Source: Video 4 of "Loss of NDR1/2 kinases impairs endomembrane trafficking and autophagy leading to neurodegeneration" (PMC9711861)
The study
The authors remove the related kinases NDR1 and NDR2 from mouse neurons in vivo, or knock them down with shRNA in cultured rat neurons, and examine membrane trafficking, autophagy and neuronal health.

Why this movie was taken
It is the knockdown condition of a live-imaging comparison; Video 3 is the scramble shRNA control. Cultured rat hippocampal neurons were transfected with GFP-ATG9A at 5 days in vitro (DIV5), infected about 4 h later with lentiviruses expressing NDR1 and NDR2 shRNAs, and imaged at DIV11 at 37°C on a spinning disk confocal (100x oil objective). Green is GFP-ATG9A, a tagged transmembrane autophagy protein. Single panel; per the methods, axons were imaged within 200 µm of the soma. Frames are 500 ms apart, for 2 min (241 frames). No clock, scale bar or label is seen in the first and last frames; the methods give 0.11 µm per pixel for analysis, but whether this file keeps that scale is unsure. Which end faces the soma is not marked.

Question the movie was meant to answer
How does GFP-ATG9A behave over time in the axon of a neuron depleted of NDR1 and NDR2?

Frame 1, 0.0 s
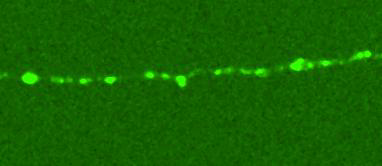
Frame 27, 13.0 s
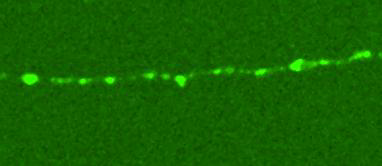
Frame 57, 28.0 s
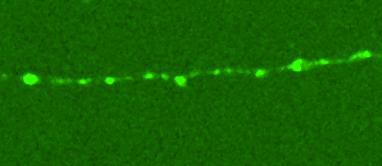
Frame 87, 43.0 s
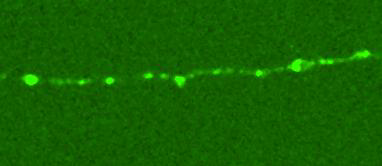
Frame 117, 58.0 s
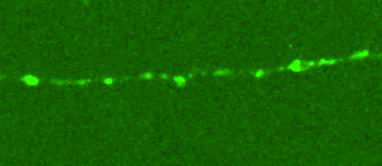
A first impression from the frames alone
ATG9A carriers move at motor-like speed but stop at the next pool. Seen: a small punctum leaves the mid-axon pool at about 14 s, covers nearly 2 µm in about 2 s (if the published scale holds), pauses about 4 s, then creeps and is lost by 27 s as the accumulation gains a tapered extension. Established: about 1 µm/s suits microtubule motors. Inference: after NDR1/2 knockdown the motor step may be intact while run length is cut short by capture, premature motor detachment or crowding at pools. That would be a more specific defect than generally slow transport, and total displacement alone would not separate the two.

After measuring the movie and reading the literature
Autophagy vesicle passes one cluster, joins the next
In one nerve fibre depleted of two kinases, a small autophagy vesicle moved through one stationary cluster, stalled in the bare stretch beyond it and then joined the next cluster; vesicles in the one control fibre also stall and can stop at clusters, so two movies cannot show a special "stopping at clusters" defect.

What cannot be tested comes first: whether NDR1/2 loss changes run length or stopping at ATG9A pools needs many axons, and the paper supplies one movie per condition. I could trace 2 knockdown and 7 scramble carriers, by guided tracking.

The reported punctum is real. It emerges right of the mid-axon pool at 13-14 s, runs at about 0.7 µm/s, pauses about 4.5 s, creeps at 0.09 µm/s and reaches the big accumulation at 27-28 s. The accumulation's left flank brightens then by more than drift gives. The scale fits Fig 5H.

Tracking changes the story. The punctum is already left of the pool at frame 1, makes short hops, and crosses the pool in about 1.5 s. The pool shows no extra loss, so passage is likelier than budding, although identity is unresolved for one or two frames. Its long pause lies between pools. A second carrier also crossed a pool, in 3 s.

In scramble, 3 of 15 traced pool crossings lasted over 5 s, pauses reached about 15 s, and at least 1 of 7 carriers ended at a patch. Pause sites were not measurably tied to bright places or static peaks in either movie, with little power.

Two measurements go against a plain 'same as control' reading. Both knockdown carriers ended at stationary patches, against 1 to about 3 of 7 in scramble (p=0.08-0.44). Both were also slower than all seven scramble carriers (peak 0.96 and 0.73 against 1.33-1.74 µm/s; p=0.056), which weakens the 'motor step intact' claim in this axon. Over 37 and 138 vesicles, however, the paper finds velocity and net displacement unchanged (Fig S5E), so I give these one-axon differences little weight.

The paper already reports fewer movers, stationary clusters and unchanged velocity (Figs 5H-I). It did not score pauses or run length; its displacements pile near 16 µm, and only objects present in most frames were traced, which leaves a small opening. Normal-speed cargo captured at terminals is established for Rab6, and pausing at microtubule ends for synaptic vesicle precursors.

Best reading: one of the few moving carriers, in ordinary stop-and-go transport, joined an existing accumulation. Motor drive is inferred from speed; cause of the pause, synapse identity and direction to the soma are untested. Rescoring the authors' kymographs for run length and end position would settle it.

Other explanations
1. NDR1/2 loss leaves run speed intact but shortens runs by capture at pools (about 10%). For: 2 of 2 knockdown carriers end at patches; net travel 5.0 and 6.7 µm against 5.5-21.6 µm in scramble. Against: 2 of 2 crossed a pool first; P1's pause was in a gap; scramble carriers stop at patches too; knockdown peak speeds were lower in this sample, not equal; traces are cut by field edges; paper finds net displacement unchanged.
2. Generally slower ATG9A transport in knockdown (about 15%). For: 2 of 2 below all 7 scramble (p=0.056). Against: one axon each; Fig S5E velocity ns over 37 and 138 vesicles.
3. Pool-independent pause, for example a microtubule end or motor detachment, as the cause of P1's single gap pause (about 30%; compatible with the main reading and not knockdown-specific). For: pause in nearly bare axon, then creep. Against: no other carrier tests the site; no marker. A faint static spot at x 280 lies under the pause, but such coincidence was not above chance.
4. Overexpression crowding contributing to the pools (about 15%). For: Video 4 is brighter and saturates. Against: quick pool passage.
5. P1 budded from the mid-axon pool (about 10%). Against: pre-track and pool signal. For: identity unresolved for 1-2 frames.
6. Drift or focus (under 3%). Against: about 40 px of motion past pools that move about 1 px.

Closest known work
PMC9711861 (source, opened): same cells; already reports unchanged velocity and displacement, fewer movers, stationary clusters; does not score pauses. PMC7360120 (opened), nearest for the idea: ELKS1 captures mobile Rab6 cargo at presynaptic terminals; without ELKS1 instant speed is normal and net speed rises, attributed to fewer pauses. Same logic (speed intact, capture altered), different cargo and gene. PMC7873188 (opened): synaptic vesicle precursors pause at microtubule ends in C. elegans and may traverse or pause at one site. PMC5940238 (opened): AP-4 loss mislocalises ATG9A and reduces LC3 vesicle mobility; no ATG9A pauses in the passages read. PMC13419745 (opened): KIF1A loss lowers axonal ATG9; no pausing at clusters in the passages read. Abstracts only: PMC9298430 and PMC10101500, ATG-9 at synapses; PMC12706973, Atg9 accumulations in Plekhg5 mice. Left as new: only an untested question, whether ATG9A carriers end at clusters more often after NDR1/2 loss.

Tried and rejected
Budding from the mid-axon pool: unlikely. Pauses at bright pools: no enrichment detected. Pauses at faint static puncta (x 241, 280): not above chance. Drift as the cause of the frame 55 flank step: rejected; not rejected for later growth. Knockdown and scramble speeds alike: not supported in these two movies (0 of 2 knockdown carriers reach the scramble range). Line detector (Video 4 71-111, Video 3 2121-2250 leftward hits at 0.66-0.88 µm/s): counts one bright carrier many times and the movies differ in brightness, so only a visibility check, not an event count. Traces follow waypoints chosen by eye; C2 and C5 may be one carrier with a stay of about 10 s in the pool at x 92-132, which would make scramble 6 carriers.

